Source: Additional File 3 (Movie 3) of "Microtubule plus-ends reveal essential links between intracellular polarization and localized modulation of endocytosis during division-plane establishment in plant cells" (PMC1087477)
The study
The authors film live tobacco BY-2 suspension cells carrying fluorescent microtubule markers, to study how microtubules behave and what part they play in setting the plane of cell division.

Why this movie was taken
It is a check on the main marker before the division experiments. The cells are co-transformed with GFP-AtEB1 (green), an Arabidopsis EB1 fusion used to mark microtubule plus ends, and YFP-CLIP170 (red), a fusion of another microtubule plus-end-binding protein. No drug treatment is mentioned. The text presents it alongside interphase cells, but the stage of this cell is not stated. Three panels, apparently the same field: green channel on the left, red in the middle, overlay on the right (yellow where both signals overlap). Confocal time-lapse covering 6 min of real time, played 60 times faster; no clock or scale bar is seen in the frames supplied. The first frame carries a printed author credit.

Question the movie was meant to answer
How do the GFP-AtEB1 and YFP-CLIP170 signals compare in position and movement over time?

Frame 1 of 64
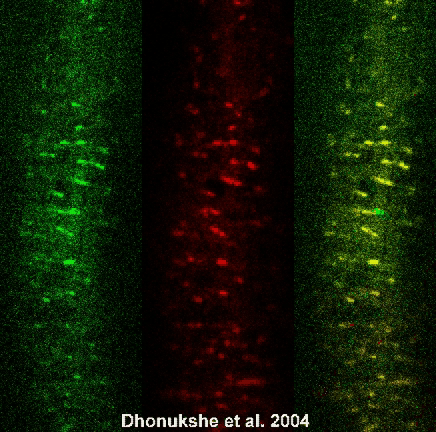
The cortex of a living tobacco BY-2 cell appears here with many microtubule ends marked at once. Plant cortical microtubules lie beneath the plasma membrane, without a centrosome, and their plus ends alternate between growth and shrinkage. In other systems, EB1 recognises the recently added, GTP-like tubulin at a growing end and falls off as that lattice ages, leaving a short comet that exchanges its molecules rather than carrying them along. CLIP170 can bind both EB1's tail and tubulin through its CAP-Gly domains, so it often depends on EB1 to reach the tip. The experiment asks whether the two fusions mark the same ends and move together.

At this moment, most distinct GFP-AtEB1 dashes coincide with YFP-CLIP170 dashes, suggesting that both occupy many of the same growing ends. Most dashes run across the strip of cortex, probably transverse to the cell's long axis, which fits an interphase array without proving the stage. The match is incomplete: one bright AtEB1 patch extends beyond its shared dash, and a long CLIP170 streak has only weak AtEB1. These differences argue against GFP/YFP spectral overlap explaining everything, although an end growing between sequential scans could also separate the signals. Growth itself cannot be judged from one frame.

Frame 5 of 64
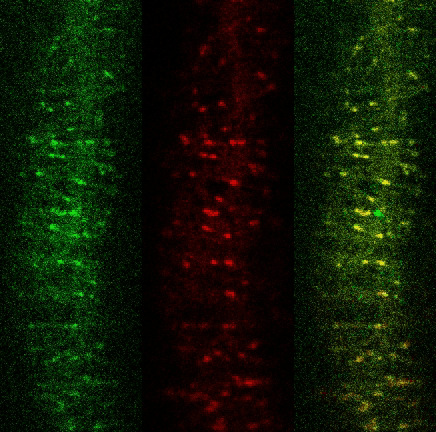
The cortical array has renewed many of its marked ends within what is effectively one time step, probably about 6 s, because the opening image is held until now. GFP-AtEB1 and YFP-CLIP170 change together: where one bright shared dash lay, two shared spots now sit on either side along the same transverse line, and other shared dashes have appeared or gone. This fits both proteins binding newly grown tips and leaving ageing lattice, with successive comets perhaps following the same bundles. A single large step cannot show which end moved where, so individual growth directions and rates remain unresolved.

The AtEB1-only patch stays almost exactly in place while its neighbours change. That makes my earlier scan-delay explanation unlikely for this patch; it is probably not a growing tip, perhaps an aggregate or an autofluorescent body. The CLIP170-rich streak also persists in place, as might happen if CLIP170 coats a bundle's lattice.

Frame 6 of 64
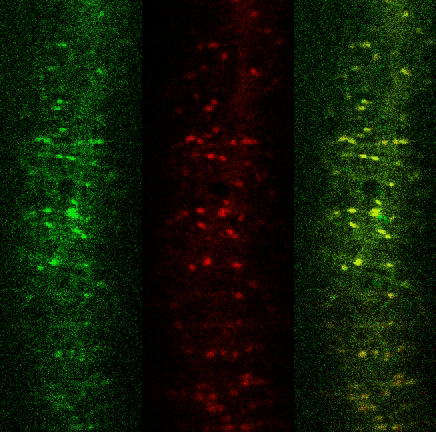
The plus ends of several cortical microtubules probably keep growing through this interval, with AtEB1 and CLIP170 advancing together. The clearest case is a tandem pair of shared dashes in the mid-cortex: both shift along their common transverse line by about one dash length, keep roughly the same spacing, and do so in both channels. This suggests two tips following each other in one bundle, each renewing its own cap. Below the AtEB1-rich patch, other shared spots appear to shift both ways, which would fit an array of mixed polarity, though pairing spots across one step remains provisional.

The AtEB1-rich patch now coincides with CLIP170, while a weaker AtEB1-only remnant lies just beside it. A growing tip may have reached that site as an unrelated body drifted slightly, so an aggregate remains only a guess. The CLIP170-rich streak has shortened and become clumpier, so my suggestion of a stable lattice coat was too strong; clustered ends are equally plausible.

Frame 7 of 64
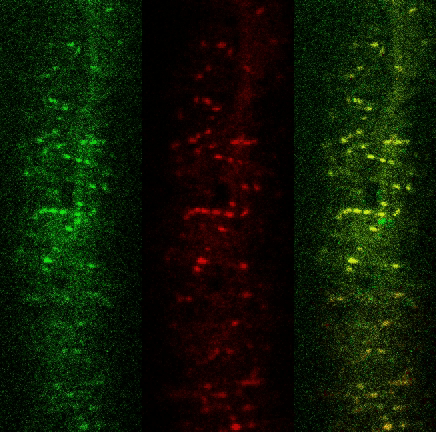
The tandem tips in the mid-cortex keep growing, shifting again along their line by about half their separation, with AtEB1 and CLIP170 in step. Many other shared dashes move by a similar distance, suggesting similar elongation rates. Nearer the top, two neighbouring dashes slide past each other in opposite directions in both channels, strengthening the case for mixed polarity.

Beside the AtEB1-rich patch, scattered shared spots give way to a long beaded row across the cortex. It is several times longer than the distance tips advance per step, so one growing end could not have made it. More likely, several ends are clustered along a bundle; brief lattice binding or a focus change is also possible.

The AtEB1-only body stays almost in place while the shared dash beside it shifts, so it still does not behave like a growing tip. The CLIP170-rich streak lower down looks more continuous again, keeping lattice binding possible.

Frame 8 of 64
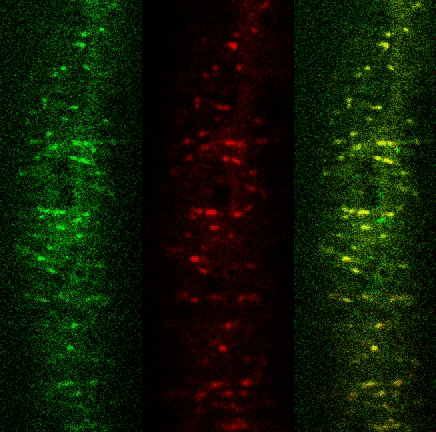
Opposing microtubule plus ends keep growing past one another, with GFP-AtEB1 and YFP-CLIP170 moving together. Below the AtEB1-only body, one bright shared dash advances to one side while its neighbour just below advances about as far the other way, so the pair has crossed over. Near the top, two dashes move together while one beside them moves toward them. Many steps again look similar, fitting steady elongation at comparable rates in an array of mixed polarity.

The long beaded row has split into separate shared dashes along the same line. This favours several ends clustered on a bundle and weakens the idea of a lattice coat. Elsewhere, the mid-cortex tandem tips now nearly abut; the rear one has perhaps gained on the other.

The AtEB1-only body again stays put and lacks CLIP170. Lower down, the CLIP170-rich streak shrinks to a compact spot with some AtEB1, so my lattice-binding reading again looks doubtful; changing end clusters fit better.

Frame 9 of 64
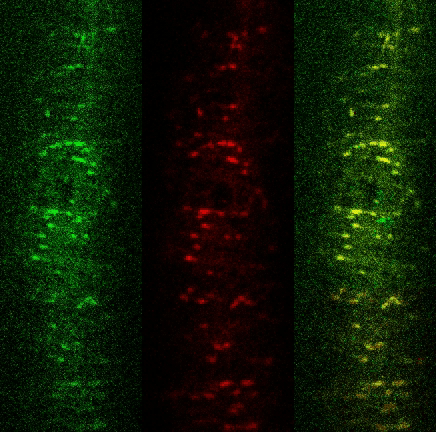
Several plus ends keep growing through the middle of the cortex, with AtEB1 and CLIP170 still in step. Below the AtEB1-only body, three shared dashes advance roughly one dash length to the same side, while a pair above the small dark area advances about as far the opposite way. The AtEB1-only body has not moved, so whole-cell drift cannot explain these opposed shifts. Near one side, a dash lying along the cell axis also advances lengthwise in both channels, so at least one end appears to grow across the mostly transverse array.

Above the dark area, shared dashes now form a shallow arch, probably ends on several curved or overlapping microtubules. Lower down, part of a straight row is replaced by a V-shaped pair of streaks in both channels. Ends growing at a crossing or a bent bundle could produce this; a branch, known from plant cortical microtubule nucleation elsewhere, is also possible, but one interval cannot decide.

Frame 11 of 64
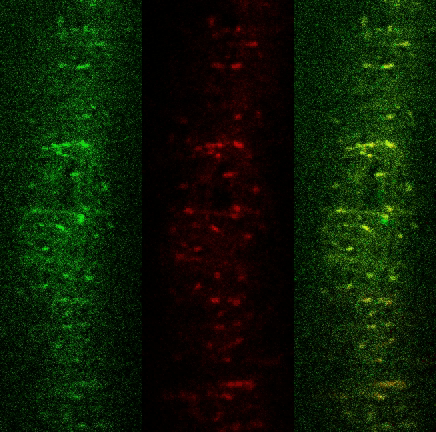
Several cortical plus ends grow steadily around the dark area, with AtEB1 and CLIP170 still in register. Above it, two shared dashes make similar successive advances toward the same flank, and below it another climbs obliquely with its dash aligned to its path, as expected for a cap renewed at a moving tip. The arch breaks into separate dashes, so it was probably several ends on neighbouring microtubules. The V-shaped pair also gives way to separate spots, leaving little support for a branch. Near the flank, one bright shared dash fades after little advance; that end may have stopped growing or left the focal plane.

Along the line beside the AtEB1-only body, a faint continuous thread in both channels now links the brighter ends. I dismissed lattice binding too readily: both fusions probably coat this bundle weakly, as EB1 fusions can elsewhere when abundant. The AtEB1-only body remains essentially stationary.

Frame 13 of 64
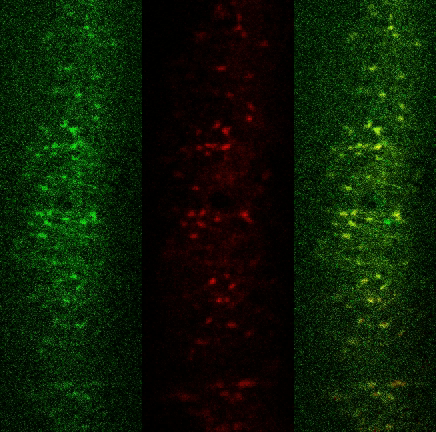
Microtubule growth continues at several ends while at least one end seems to stall, and there AtEB1 and CLIP170 part company. The oblique tip below the AtEB1-only body makes two further advances along its own axis. Above the dark area, one of the advancing ends takes a full step and then a much shorter one. At that second step its CLIP170 falls by about half while its AtEB1 spot stays as bright as before. AtEB1 keeping its brightness argues against the end having left focus; the tip is probably pausing, with CLIP170 leaving ahead of AtEB1. At the near flank, another end keeps a steady pace in the opposite direction.

From the crowded row above, an oblique shared streak rises and its spot moves farther away, so a microtubule is probably growing out of the bundle. Branched nucleation or a turning tip could do this; the origin is unresolved.

The thread beside the AtEB1-only body gives way to mostly separate spots, weakening my lattice-coat reading. The body itself drifts only slightly, still without CLIP170, as a shared end moves past it.

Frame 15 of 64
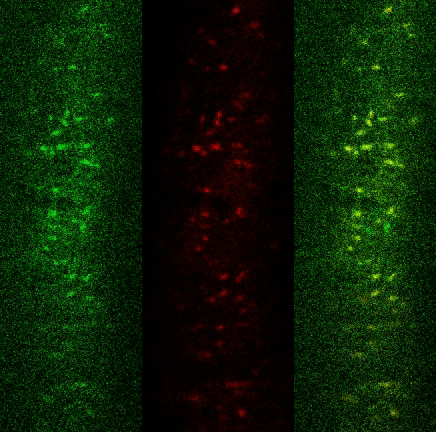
Microtubule ends probably meet and cross above the crowded row, with AtEB1 and CLIP170 still together. Two separate shared spots, near where I proposed outgrowth from the bundle, merge into one bright cluster and then part as two dashes aligned more nearly with the cell axis. Encounters between cortical microtubules elsewhere can end in crossing, bundling or shrinkage. Crossing fits best here because shared signal emerges afterward, but the merger hides which end became which.

On the other side of the row, a weak shared spot brightens and moves obliquely away, lengthening into a streak. Another microtubule is probably growing out there; overlapping ends might explain the extra length. Above the dark area, the near-flank tip makes two similar advances, so growth remains steady.

The AtEB1-only body creeps along the cell axis, more slowly than this tip and still without CLIP170. A nearby shared patch also barely advances, so co-labelling alone does not prove active growth.

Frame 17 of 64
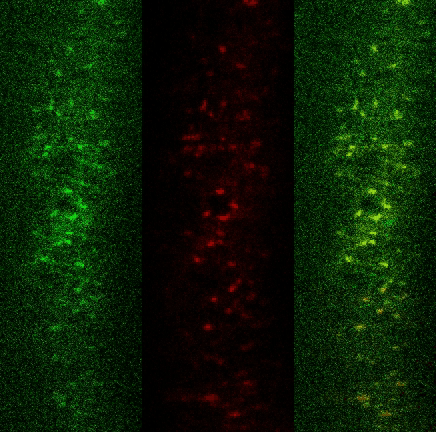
Plus ends keep elongating through the mid-cortex, with AtEB1 and CLIP170 advancing together. Below the dark area, a tandem pair of shared dashes makes two similar steps toward the same flank, and a dash above it moves the same way. That steady pace fits continued tubulin addition with cap renewal.

Just beyond the pair, two close AtEB1 spots of nearly ordinary brightness, with CLIP170 only about a third of its usual level, give way to two ends that separate steadily in opposite directions and both clearly carry CLIP170. They probably grow on antiparallel microtubules. Their paths run back to one place, so they may have started there, or two dimmer ends may have just passed each other. AtEB1 being distinct before CLIP170 would suit EB1-dependent recruitment, but this is one pair and its first CLIP170 signal is close to background.

The crowded row dims and resolves into spots on two neighbouring lines, again favouring clustered ends over a persistent lattice coat. The AtEB1-only body becomes faint and diffuse, so it may be leaving focus or dispersing.

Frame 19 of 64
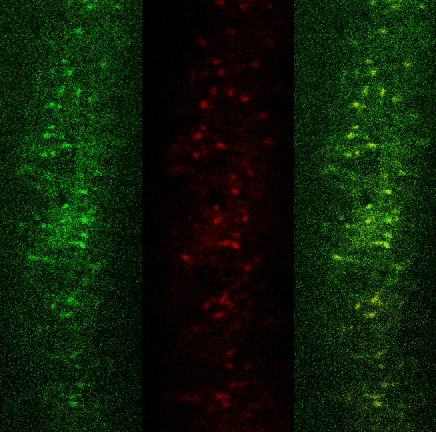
The two antiparallel ends suspected below the dark area are confirmed as growing apart. Both AtEB1 and CLIP170 step outward twice in opposite directions at a similar pace, widening the gap by nearly as much each time. Behind the end heading for the near flank, AtEB1 stretches into a thin tail, by now nearly as bright as the tip, while CLIP170 ends as a compact spot with almost nothing behind it. AtEB1 probably lingers there on ageing lattice; a CLIP170 tail in the same proportion would stand out, so its absence is not just weak signal. The fusions therefore share a tip without having identical profiles.

Above the dark area, another shared dash makes two equal advances, and the tandem tips below it move the same way with their spacing nearly unchanged, so elongation remains steady. Lower in the cell, one shared end takes about one ordinary step and then slows; CLIP170 drops sharply at the first step and AtEB1 fades more gradually, fitting a pause with cap loss, though departure from focus is possible.

The AtEB1-only body sharpens again in nearly the same place, beside a shared dash. It had probably left focus rather than dispersed.

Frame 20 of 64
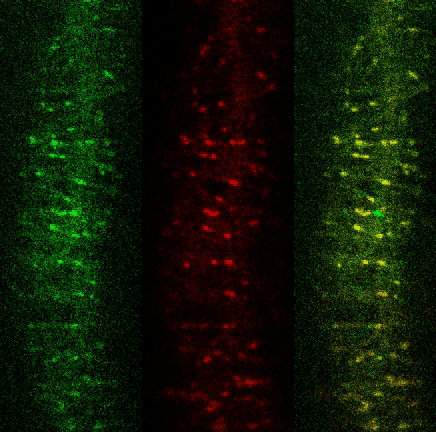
The recording restarts here, so the cortical array cannot be followed as one continuous growth step. Nearly every shared end is replaced at once, although tips had been advancing by only about a dash length, and the dark area and the AtEB1-only body jump with them. The ends now lie exactly as they did just after the opening image: the tandem tips in the mid-cortex, the AtEB1-only body beside one broad shared dash, and the long CLIP170-rich streak with weak AtEB1 lower in the cell. No growth direction, new end or stall can be assigned across this interval.

The jump does reveal a slow change. CLIP170 brightens abruptly, its tips and diffuse haze rising by about 70%, whereas the AtEB1 haze falls slightly and its tips brighten much less. CLIP170 had therefore been fading at tips and in the haze alike, probably by YFP bleaching and not by release from microtubule ends, so dim CLIP170 late in the sequence needs caution.

GFP-AtEB1 and YFP-CLIP170 still occupy most of the same transverse dashes, but this is the same array seen again and not independent confirmation.

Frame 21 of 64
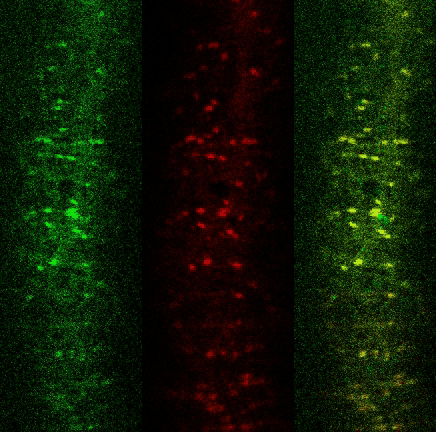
Plus ends resume stepwise growth here, each AtEB1 dash advancing with its CLIP170 partner, but this is growth already described. The interval repeats the earlier one exactly: the mid-cortex tandem tips advance again, the AtEB1-rich patch gains CLIP170 and leaves an AtEB1-only remnant beside it, and the CLIP170-rich streak breaks into clumps. Agreement between the fusions here should therefore not be counted twice.

The interval does add detail below the AtEB1-only body, where two shared dashes on one transverse line separate, each shifting outward by a similar amount. They probably mark ends of antiparallel microtubules elongating at comparable rates. Next to the body, a broad shared dash gives way to two spots on either side, so one tip probably grew up to the body while the body itself shifted slightly, still lacking CLIP170.

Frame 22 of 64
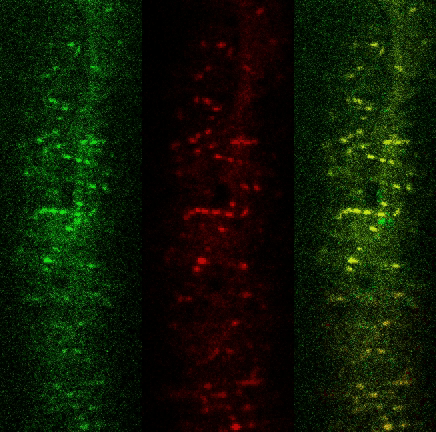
Plus ends are again elongating with AtEB1 and CLIP170 in step. The tandem tips advance by half their spacing and the beaded row reappears across the cortex in both channels, repeating the sequence seen before, so this supports a replay and is not a second burst of growth.

The repeat helps explain the row. Just before it forms, several shared spots already lie along its line, and an oblique shared dash below them disappears as the row gains a hooked end beside its former place. That dash may mark an end growing into the line, though it would have to move unusually far in one step. Converging ends could crowd together, but the nearly continuous beads still leave weak lattice binding possible.

Lower down, two shared dashes approach each other by similar amounts, showing the lead-up to the crossing described earlier and supporting opposed growth. Beside the row, the AtEB1-only body still lacks CLIP170, while an oblique shared dash next to it shifts along its own axis.

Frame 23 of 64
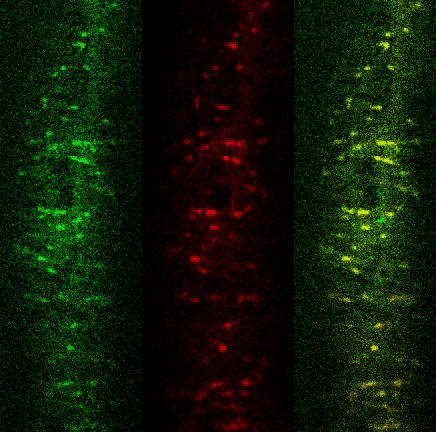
Several plus ends continue elongating with AtEB1 and CLIP170 in step, again matching growth already described: opposed dashes cross over, the beaded row splits, and the tandem tips close up. The agreement therefore strengthens the replay reading without adding an independent test.

The repeat clarifies the tandem pair: both tips advance, but the rear one slightly farther, so their AtEB1 signals nearly join while CLIP170 still shows two peaks. Unequal elongation on neighbouring microtubules in one bundle would do this.

Near the upper flank, a shared spot becomes a short dash along the cell axis, perhaps an end turning or growing across the transverse array.

Beside the dark area, a shared spot above the row disappears and a faint CLIP170 thread now lies along that edge, with no equally clear AtEB1 line. Weak lattice binding by CLIP170 is possible, but the thread is close to background. Farther out, two shared dashes dim, probably by leaving the focal plane or losing their caps.

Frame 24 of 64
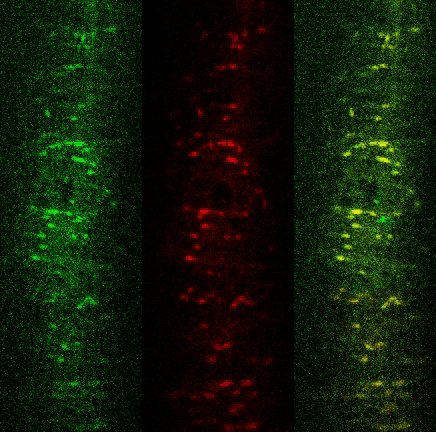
Several cortical plus ends advance by about one more dash length with AtEB1 and CLIP170 in step, again repeating growth already described: the arch and the V-shaped pair return. Three shared dashes below the dark area step toward one flank while two above it step the opposite way, and the dash along the cell axis advances lengthwise; the AtEB1-only body stays put.

The repeat clarifies the lower cell. A compact CLIP170-rich spot gives way to two neighbouring shared spots, each about one growth step to either side. They are probably ends on antiparallel microtubules that had overlapped, favouring clustered ends over a lattice coat. The V replaces the outer part of a beaded row, with one arm running obliquely off it in both channels, as ends growing at a crossing could produce.

The faint CLIP170 thread beside the dark area is gone, so my suggestion of lattice binding there has little support.

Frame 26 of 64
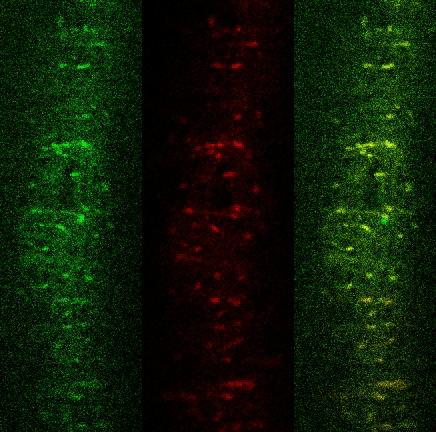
Plus ends keep growing at steady rates, with AtEB1 and CLIP170 in step, again repeating growth already described. The oblique tip below the AtEB1-only body makes two nearly equal advances. Above the dark area, one shared dash crosses inward in similar steps, while a brighter neighbour moves the other way and is then lost near the flank, perhaps following the curved cortex out of focus.

The repeat clarifies the end that fades near the opposite flank. As it slows, faint signal from both fusions lies along an oblique thread behind it, then the tip becomes diffuse. Its cap may be dispersing while some protein stays on older lattice, but a second microtubule could lie there.

Lower down, the pair in the CLIP170-rich streak's line rejoins into a streak, again with weak AtEB1. Neighbouring ends there also look CLIP170-rich, so the imbalance may be regional, perhaps optical, and is poor evidence for a special lattice coat.

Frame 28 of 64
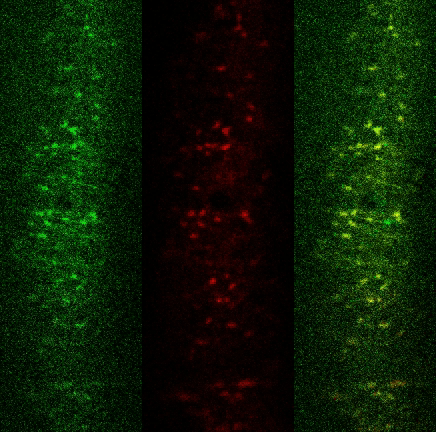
Growth continues at several ends as others stall, still repeating growth already described. The repeat clarifies the stalling end above the dark area: it advances about one dash length, then barely moves as its compact CLIP170 spot sinks into diffuse signal, while its AtEB1 spot remains as bright as before. The slowdown with AtEB1 retained favours a pause over simple departure from focus, with CLIP170 leaving first at this end. Nearby, a shared spot steadily grows the opposite way, both fusions in step.

In the lower cell, two oblique shared ends approach from opposite flanks in similar steps, roughly halving their gap, so opposed growth is not confined to the transverse rows.

Above the crowded row, a second shared spot appears beside the rising one; several ends may be leaving the bundle, or one may have entered focus. The thread breaks into spots again, so lattice binding there is at most brief, and the AtEB1-only body still lacks CLIP170.

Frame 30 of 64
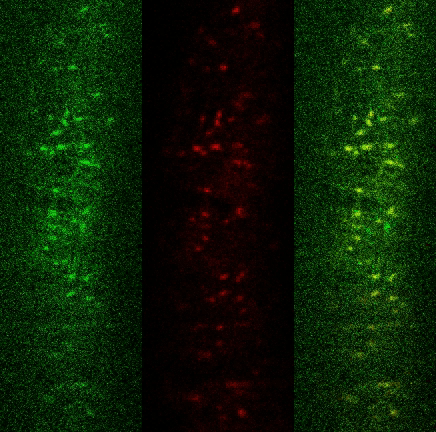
Microtubule ends again meet above the crowded row, merging into one bright cluster and re-emerging as separate dashes with AtEB1 and CLIP170 still together. This repeats the earlier encounter, so it does not count as a second one. Below the row, the lengthening oblique streak resolves into two CLIP170 peaks. The farther peak lies well beyond one usual growth step, so two ends in tandem fit better than one stretched cap.

In the lower cell, the two oblique ends keep their steady pace and draw level on separate lines, supporting independent, opposed growth. Just below, a shared pair on one transverse line separates. One end takes two equal steps, while the other takes one, then barely moves, probably pausing. There AtEB1 falls almost to background while CLIP170 keeps about two-thirds of its brightness. That is the reverse of the stalled end above the dark area, so no fixed order of release is supported.

The AtEB1-only body creeps slightly along the cell axis, still without CLIP170.

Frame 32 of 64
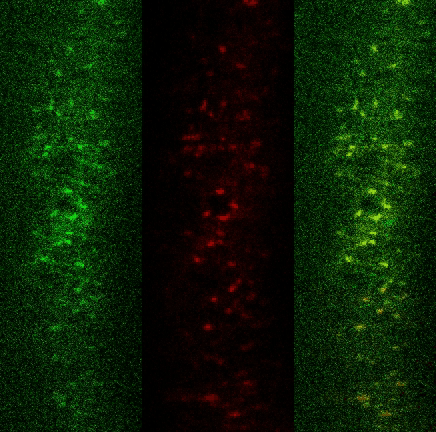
Plus ends elongate across the mid-cortex with AtEB1 and CLIP170 in step, replaying growth already described. The tandem tips below the dark area and the dash above it each take two similar steps toward the same flank, while ends in the lower cell advance as evenly the opposite way.

The repeat sharpens the antiparallel pair just beyond the tandem tips. It begins as two close AtEB1 spots near ordinary brightness with CLIP170 only about a third of its usual level. One step later, when the ends stand clearly apart, both already carry ordinary CLIP170, and the near-flank end brightens a little more in the next step. Any lag is therefore about one step. This gives modest support to EB1-dependent recruitment of CLIP170, though it is one pair and some other AtEB1 spots briefly look CLIP170-poor too.

Beneath the dark area, two opposed shared dashes close on each other until one long dash lies there, probably overlapping ends, and a separate shared spot appears beside it; which end is which is unresolved. The crowded row again breaks into spots on two lines, and the AtEB1-only body fades in place, still lacking CLIP170.

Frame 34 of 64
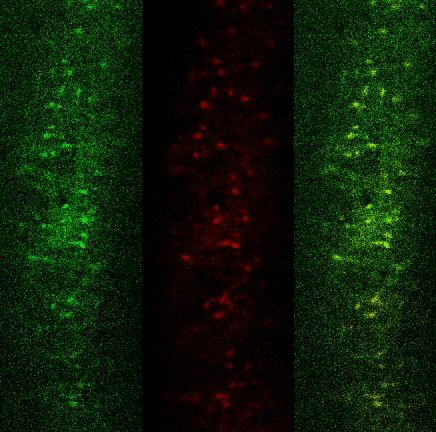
Growth in different directions continues at similar rates, with AtEB1 and CLIP170 in step, still replaying the earlier sequence. The antiparallel ends below the dark area each step outward twice. AtEB1 again trails as a thin tail behind the near-flank end, finally almost as bright as the tip itself. CLIP170 there is a dim, smeared patch for one step, then compact at the tip with almost none along the tail. The difference probably reflects how long each protein stays on ageing lattice, since a CLIP170 tail in the same proportion would have been visible.

The repeat adds detail above the crowded row. Two shared ends advance along the cell axis in steps similar to those of transverse ends, while a third moves obliquely beside them. This favours several outgoing microtubules over one turning tip.

In the lower cell, shared spots crowd into a branched-looking cluster in both channels. Separate spots preceded it, so an encounter fits better than branched nucleation. The AtEB1-only body sharpens again in place as shared ends pass it.

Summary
Cortical microtubules in this BY-2 cell grow from scattered plus ends beneath the plasma membrane. Elsewhere, EB1 recognises freshly added tubulin and leaves as the lattice ages, making a comet; animal CLIP170 binds both EB1's tail and tubulin [PMC3303835]. Most shared AtEB1–CLIP170 dashes here are transverse, fitting an interphase array without proving the stage.

The file holds only 16 distinct images: one held opening image (frames 1–4), then a 15-image sequence (frames 5–19) shown four times (20–34, 35–49, 50–64). At the nominal 6 s per frame the sequence spans 84 s and the stated 6 min would count the repeats; if 6 min is the true duration, the interval is nearer 24 s.

Tandem tips advance together (frames 5–8, ~0–18 s nominal), and opposed ends pass one another (frames 6–9, ~6–24 s). One end then slows and loses CLIP170 while keeping AtEB1, probably pausing (frames 11–13, ~36–48 s). Ends meet and probably cross above a crowded row (frames 13–15, ~48–60 s), while two antiparallel ends grow apart (frames 15–19, ~60–84 s). CLIP170 dims by about 40% over the sequence, at tips and in the haze alike, probably by YFP bleaching.

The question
GFP-AtEB1 and YFP-CLIP170 mark mostly the same ends: roughly three-quarters or more of detected AtEB1 spots have a CLIP170 spot in the same place, against about 5% by chance. These advance together, at similar steps and in opposing directions. Frames 1 and 9 show the shared positions; frames 5–9 and 15–19 show the shared movement. The match is not complete: an AtEB1 tail lacks CLIP170 (frame 19), and one body carries AtEB1-channel signal alone.

The movie answers clearly for co-localisation and co-movement at many ends, but only partly for exact timing and profile. The repeats add no independent evidence. Spectral leakage is unlikely to explain the match: the AtEB1 tail has almost no CLIP170, so GFP leakage is small, and in the CLIP170-rich streak AtEB1 falls to a fifth to a third of CLIP170 (frames 5–6), although the two are about equal at ordinary dashes. The AtEB1-only body is weaker evidence because it may be autofluorescent. Binding between the proteins is not tested.

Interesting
1. AtEB1 is near ordinary brightness when CLIP170 is only a third of its usual level on the emerging antiparallel pair (frame 15); CLIP170 is ordinary one step later. AtEB1 also trails behind one tip (frame 19). CLIP170 may need EB1 for recruitment, or leave ageing lattice sooner. At stalled ends the order varies: CLIP170 falls first at one (frame 13), AtEB1 at another (frame 15). Confidence is low: single ends. Faster simultaneous two-channel imaging with swapped fluorophores, then EB1 depletion or CLIP170 lacking its CAP-Gly domains, would test this.

2. Opposed ends pass while both keep growing (frames 6–9), so the array is probably of mixed polarity and tolerates antiparallel encounters. In Arabidopsis, cortical crossovers far outnumber encounter-based catastrophes [PMC4715342]. Confidence in opposed growth is high; whether these ends share bundles is uncertain. Tracking comets with a tubulin marker would show bundling, crossing and shrinkage.

3. One AtEB1-rich body lacks CLIP170 and only creeps while tips pass it (frames 5–19), fading and sharpening again. It could be an aggregate, an organelle or autofluorescence; I am fairly sure only that it is not a growing tip. Untransformed cells, organelle dyes and photobleaching would separate these.

